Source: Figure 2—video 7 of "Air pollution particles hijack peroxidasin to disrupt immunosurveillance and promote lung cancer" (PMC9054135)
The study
The authors expose mice to fine particles from polluted air (PM1) or tobacco smoke (TSP) through the trachea, and study the lung tissue, its collagen and the movement of T cells in it.

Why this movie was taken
It is one of a set filmed on lung slices from particle-exposed mice, pretreated with either PBS or collagenase D, an enzyme that digests collagen. Here a 50 µm frozen section of lung from a TSP-exposed mouse was treated with collagenase D (50 µg/mL, 5 min) and rinsed. Jurkat T cells (a human T cell line) stained with Calcein-AM (green) were added at one side of the slice, left 1 h at 37°C and gently washed; the chemokine IP-10 was added on the other side (which side of the frame is not stated). Red is collagen IV in the tissue. Single panel, confocal. The methods give one image every 3 min for 1 h, but the file has about 51 distinct frames, so the exact timing is unsure. No clock or scale bar is visible in the supplied frames.

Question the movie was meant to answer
How, if at all, do the T cells move on TSP-exposed lung tissue after collagenase D pretreatment?

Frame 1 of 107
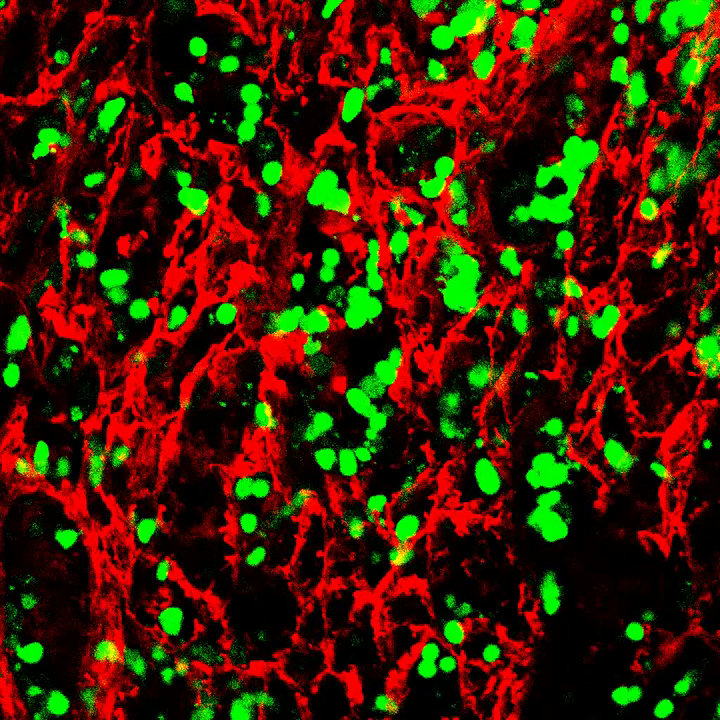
The living players here are Jurkat T cells, sitting on a dead scaffold: a frozen slice of mouse lung whose own cells no longer respond. Collagen IV, the sheet-forming collagen of basement membranes, outlines the alveolar walls and probably their capillaries, and the dark gaps are mostly former airspaces. T cells generally crawl by pushing out an actin-rich front and contracting the rear, squeezing through matrix pores or following fibres. IP-10 (CXCL10) can steer them through the receptor CXCR3. The experiment asks whether the cells move across smoke-particle-exposed lung once collagenase D has cut some of its collagen, which could remove a barrier but also footholds.

At this starting point the collagen IV network is still extensive, with branching strands and thick patches, so the brief digestion has not erased it; how much it loosened cannot be judged without the PBS-treated slice. T cells are already spread throughout the field after their hour of loading. They retain calcein, which indicates live cells with intact membranes. Many are round, singly or in clumps within the gaps, while some are oval or tapered beside strands, perhaps polarised or simply squeezed. Dimmer, blurred cells probably lie at other depths. One frame cannot show who is migrating, or toward what.

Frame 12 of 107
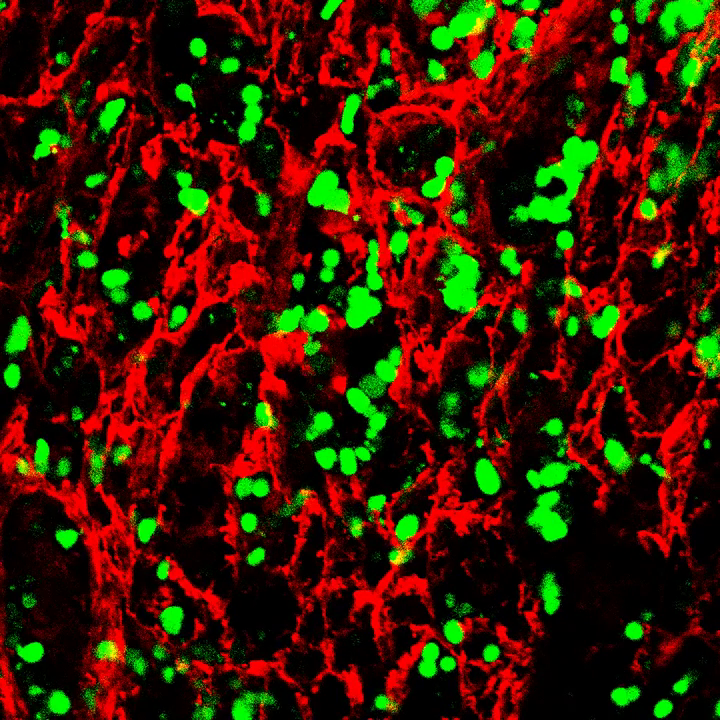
Most T cells are still holding their places, so any migration so far belongs to a minority. The clearest shape change is in a cell just above a collagen IV junction in the upper part of the field: it stretches from a plump oval into a slender rod, about a fifth longer and a fifth narrower, close to its original site. Growing longer while thinning suggests active remodelling of its actin cortex, perhaps to squeeze through a gap, though tilting could look similar. Beside a strand near the far edge, another cell gains a small round lobe on the side facing its neighbour, possibly a protrusion or bleb.

Two round cells, one near a collagen patch and one beside a branching strand, vanish together by the middle of the interval, and a clump in a large gap loses about a fifth of its outline at the same time. The whole field dims slightly, collagen IV included, which fits bleaching, but bleaching cannot remove single bright cells while their neighbours remain. They may have crawled out of the focal plane, detached or lysed. The collagen IV scaffold keeps its architecture, and no common direction is apparent.

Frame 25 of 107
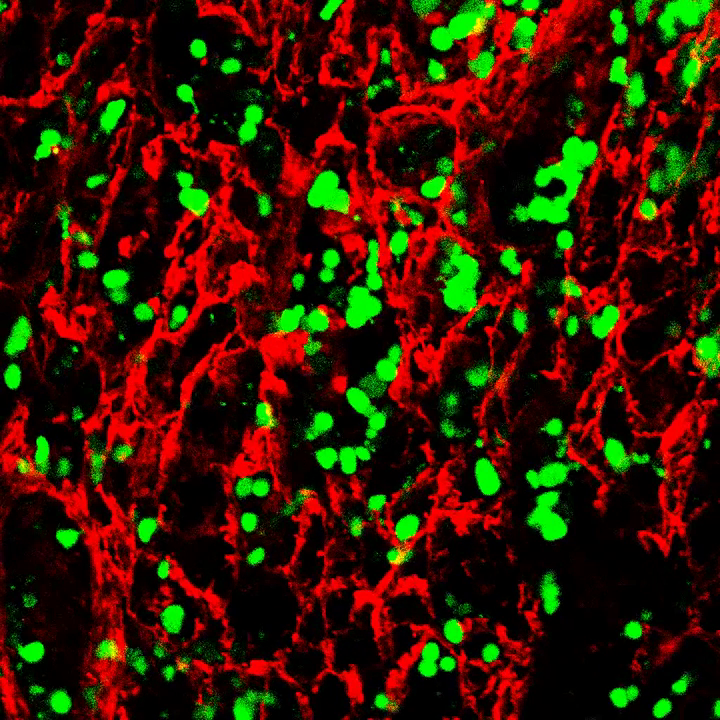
Individual T cells are dropping out of view while most of the population stays put, so what shows is scattered loss from the focal plane rather than travel along the tissue. The rod-shaped cell above the collagen IV junction disappears early in the interval, and no matching cell turns up nearby. Its earlier stretching could have been the start of crawling to another depth, but detachment or death would leave the same empty site.

Late in the interval, the top cell of a three-cell stack gives way to faint haze, and one of a pair against a ring-like collagen IV wall shrinks and dims while its partner remains bright. A cell on a thin strand toward the far edge dims and then vanishes. The one lateral change is small: the lobe beside the far-edge strand separates from its parent and comes to lie against the oval cell next to it, a shift well under a cell diameter, perhaps as a shed fragment or a reaching process. Vertical migration into or off the slice would fit the losses, but so would detachment or calcein leaking through a ruptured membrane. The collagen IV around these sites shows no new opening, and no shared heading toward IP-10 is evident.

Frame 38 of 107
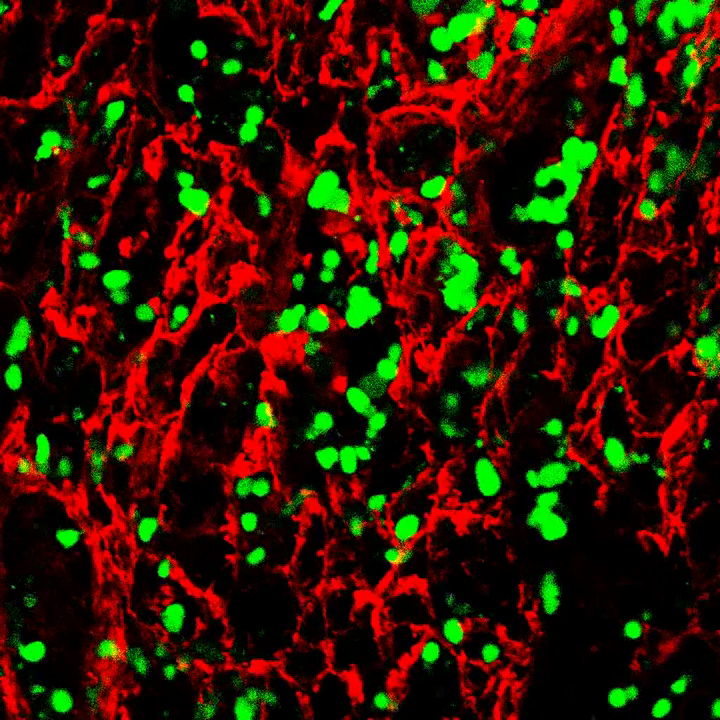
T cells continue to leave the imaged plane one by one, now mainly from small groups, while most neighbours hold their places. In a trio beside a collagen IV strand near the lower edge, two cells disappear late in the interval, and the lower cell of a short column near the centre goes at the same time. The already fading cell above a bright one beside the ring-like collagen IV wall is also gone. Their remaining partners stay bright, so loss looks like an individual cell's fate, perhaps release from a weak contact, crawling to another depth or lysis.

An oval cell by an upper strand keeps its place but loses about a third of its outline between successive images, too abruptly for bleaching; unlike the rod-shaped cell, it becomes shorter as well as slimmer, as if part of it, or an overlapping cell, had left the plane. Near the far edge, a dim cell stands out better, but only because the haze beside it fades; it was there before, so it gives no evidence of a cell arriving in focus. The collagen IV keeps its architecture, and no lateral stream toward IP-10 has formed.

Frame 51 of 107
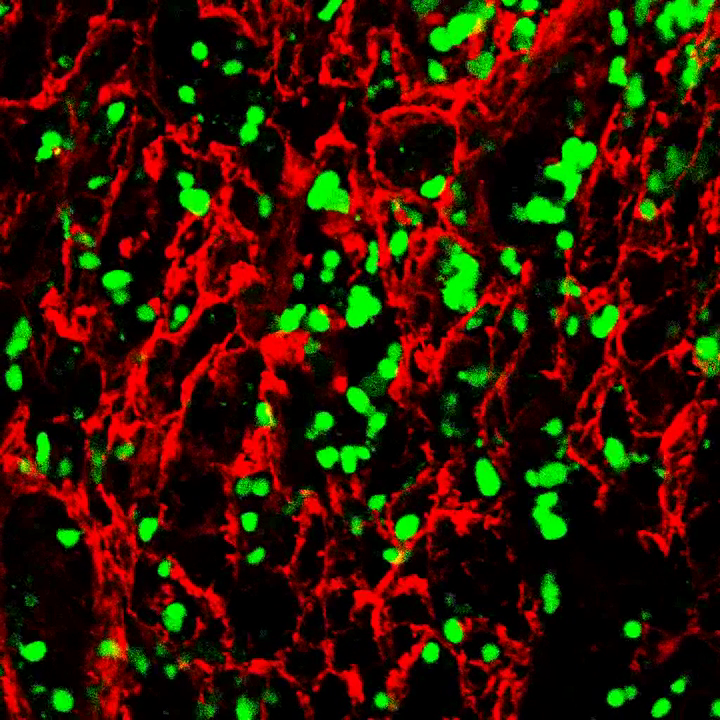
T cells are now letting go within the clump in the large former airspace, while the rest of the population again stays put. Midway through the interval the clump's hooked arm is still complete. It then shortens abruptly to a blunt point, and the link to the lower cells breaks, leaving two separate groups. At least one cell has probably left the focal plane, by detaching, crawling to another depth or lysing. Cells held mainly by neighbours, with little collagen IV beneath them, might be easier to lose, but wall-associated cells have vanished too. No matching cell appears nearby, so outward crawling along the tissue is not supported.

A blurred cell further down, beside a strand, flattens in place, which could be a change in depth or shape. The collagen IV around the clump does not open or shift, so tissue movement does not explain its break-up. There is still no shared heading that would indicate chemotaxis toward IP-10.

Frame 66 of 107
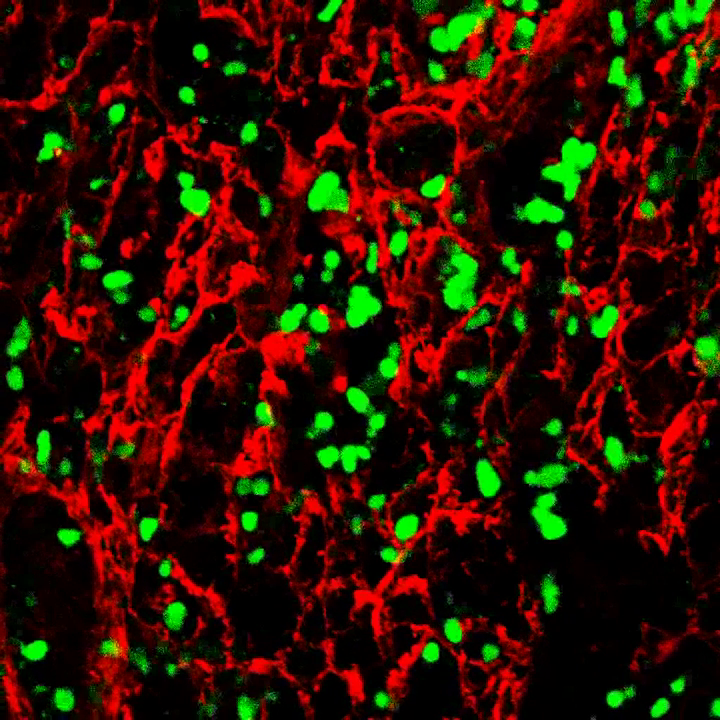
T cells keep leaving the imaged plane singly, while most stay anchored or stalled where they were. Midway through the interval, the upper cell of a pair in the upper field vanishes and its partner stays bright at its original site. A solitary round cell in the collagen IV-poor gap near the lower corner is lost at the same time, so loss does not require a group. Neither reappears nearby. A crowded aggregate in the upper corner opens abruptly into separate bodies at the start of the interval, with its remaining cells as bright as before, so a member has probably left there too. These abrupt losses would fit detachment or membrane rupture, but a quick move to another depth remains possible at this sampling.

Other cells fade more gradually: the haze near the far edge thins out, and the flattened cell beside a strand becomes slimmer. Dim cells throughout the field are losing signal at similar rates, and the collagen IV is weakening slightly as well, so bleaching probably contributes, alongside any sinking, rising or calcein leakage. The collagen IV network stays sharp, which makes focus drift an unlikely cause, and no shared heading toward IP-10 emerges.

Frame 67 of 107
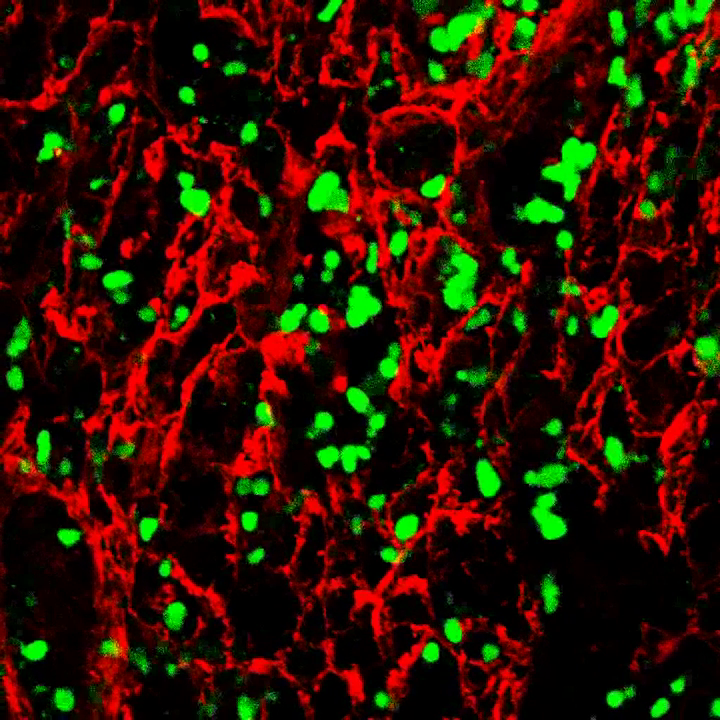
The T cells show no detectable movement, shape change or loss over this single-frame step. The split clump in the large former airspace, the partner left behind in the upper pair and the flattened cell beside a strand all keep their outlines, and the collagen IV scaffold is unchanged. Because the file repeats many of its images, this is probably the same time point shown twice, so the stillness is not evidence that the cells have stopped moving.

The reading so far therefore stands: most cells stay in place, a minority leave the imaged plane one at a time, and no shared heading toward IP-10 has appeared. Whether the stationary cells are adhering firmly, trapped in the remaining matrix or simply not responding to IP-10 is still open.

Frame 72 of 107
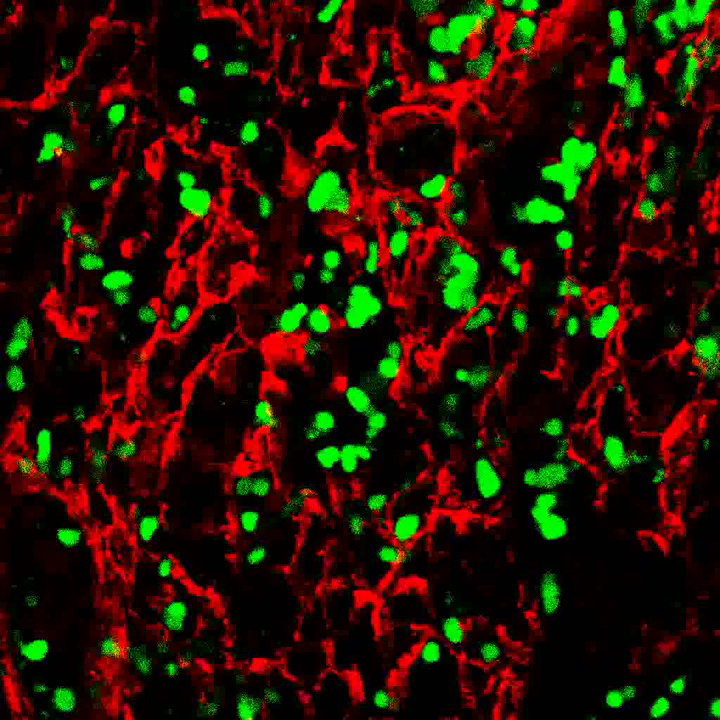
The T cells held their positions over this short step: no cell clearly crawls, changes shape, leaves the imaged plane or enters it. The two halves of the split clump, the cells lodged against collagen IV strands and the dim two-lobed cell in mid-field all keep their outlines. Unlike the last step, this one reaches a new time point, but only one, so the stillness covers probably about three minutes and carries little weight. It fits cells that are adherent, trapped or unresponsive to IP-10, and equally a pause between occasional departures.

The finest collagen IV strands look fainter and coarser throughout the field, but this matches video compression and should not be read as continuing digestion. The main strands and junctions stay in place, and the enzyme had been rinsed away before the cells were added. There is still no shared heading toward IP-10.

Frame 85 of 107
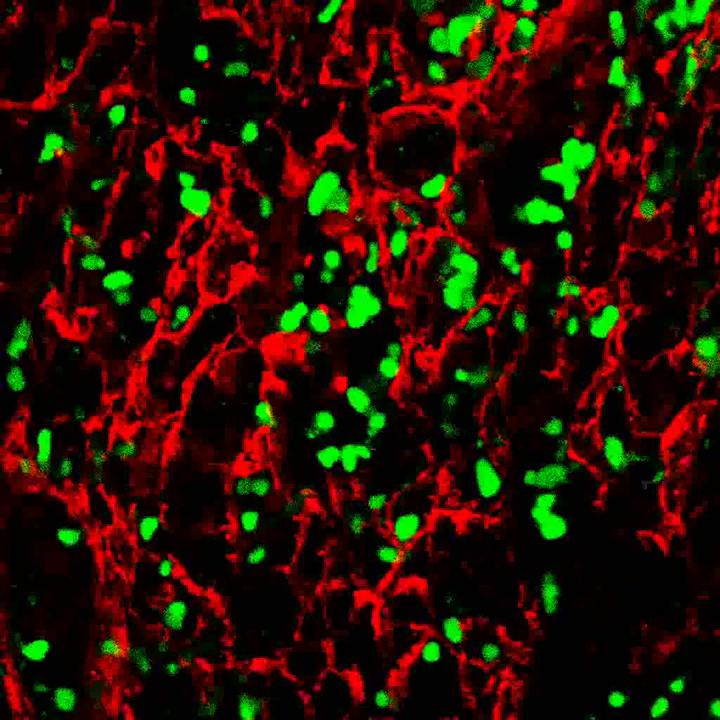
The T cell population is almost static over the two new time points in this interval: nearly every cell keeps its place and outline, including the split clump, the chain of cells in the central gap and those wedged along collagen IV strands. The one clear change is in the collagen IV-poor gap near the lower corner, where a dim body beside a bright round cell finishes fading and drops out of view. The bright cell's own outline does not change, so the dim body was more likely a separate cell or fragment than a retracted protrusion, lost by leakage, bleaching or a change in depth.

No bright cell leaves here, whereas most earlier intervals of similar length lost one or more. Loosely held cells may already have gone, leaving those that adhere more firmly or are trapped, though two time points are few. Weak sensing is another possibility: in another study only about 2% of control Jurkat cells stained for CXCR3 until the receptor was transfected in (PMC514893). The IP-10 gradient may also have flattened. Stillness alone cannot be put down to the collagen that remains. No shared heading has appeared.

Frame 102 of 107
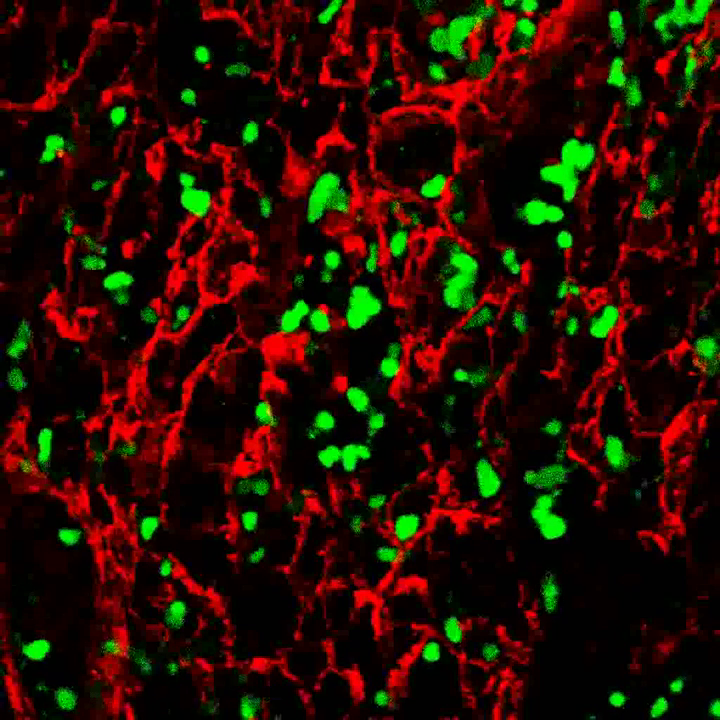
Nearly all the T cells stay in place over another three time points, but one more cell is lost abruptly. A dim round cell above a collagen IV band near one side of the field is plainly visible at first and then gone in the next image, while the elongated cell beside it stays bright. Departures therefore continue, only rarely. The central chain, the split clump and the cells wedged along collagen IV strands keep their positions, so the population is largely settled rather than migrating.

Slow fading also continues. The flattened cell beside a strand becomes dimmer and thinner, a small oval cell in the upper field shrinks in place, and the large cell near the upper collagen IV patches narrows slightly. Bleaching is the simplest cause, since the dimmer cells fade together and the brightest ones are saturated and would hide a modest loss; sinking or calcein leakage could add to it. Bleaching does not explain the sudden disappearance.

The collagen IV scaffold does not open, and no movement toward IP-10 appears. Firm adhesion, trapping and weak chemokine sensing all remain possible.

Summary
Jurkat T cells sit on a non-living lung scaffold, where crawling would need grip on matrix, actin-driven extension and perhaps CXCR3 sensing of IP-10. Collagenase D might remove barriers but also footholds. The collagen IV network stayed extensive throughout and no openings appeared, although its signal dimmed along with the cells'.

The file holds 18 distinct images, a new one every sixth frame. From frame 6 to frame 60, roughly a dozen cells dropped out of the imaged plane one or a few at a time, out of about 170 at the start, while neighbours remained. A rod-shaped cell lengthened by frame 12 and was gone by frame 18. Small groups lost members by frame 36, and the airspace clump split at frame 48. From frame 66 to 102 the population was nearly static, with one further abrupt loss at frame 90. Slow fading ran through the whole movie, probably largely bleaching. Exit in depth, detachment and lysis could each explain the sudden losses. At the stated three minutes per image, the main losses fill the first 30 minutes of about 51.

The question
After collagenase D, most T cells on this TSP-exposed tissue show little lateral movement and no common heading toward IP-10. The movie answers partly. In stroma of human lung tumour slices, resident CD8 T cells crawled at about 3 µm per minute (PMC4600956), roughly a cell diameter between images here, so comparable crawling should be obvious. Instead, the clearest candidate, an elongated cell in an airspace near one side, advanced only about three-quarters of a cell diameter in the whole movie. Movement in depth is possible but not demonstrated, so disappearances cannot be counted as migration. In the companion PBS-treated TSP movie, about 70 cells fade without a sudden loss or clear crawling. Sudden losses therefore appear only in the digested slice of this pair, but that control has seven images, fewer cells and unknown timing, so one pair cannot establish that digestion increased motility. The IP-10 side is unknown, cells already occupy the field at the start, and CXCR3 responsiveness is untested here; control Jurkat cells in another study were only about 2% CXCR3-positive (PMC514893).

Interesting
1. Losses concentrate before frame 66, then become rare. Weakly held cells may leave first, exposing differences in adhesion. I am confident of the pattern, but not its cause. Z-stacks, a membrane-rupture dye and integrin blockade would separate exit, death and detachment.

2. A few cells change shape as if active. The rod-shaped cell lengthened before vanishing, a lobe near the far edge moved from one cell to its neighbour (frames 12–18), and the elongated airspace cell slowly shifted both its ends the same way. This could be squeezing, slow creeping, tilting or blebbing during death. Confidence in the cause is low. Three-dimensional imaging with an actin reporter and a caspase dye would test it.

3. Between frames 1 and 102, cells near opposite edges shift toward the centre by less than a cell diameter. The collagen IV around them shifts inward too, by up to about a third to a half of a cell diameter, so the tissue carries much of this motion, although some cells move further than it does. It is gradual, and no such inward shift of collagen IV appears in the PBS-treated TSP movie or the collagenase-treated PM1 movie. The section probably contracted or settled. Confidence that this is not chemotaxis is high. Fixed cells or beads on the same slice would confirm it.

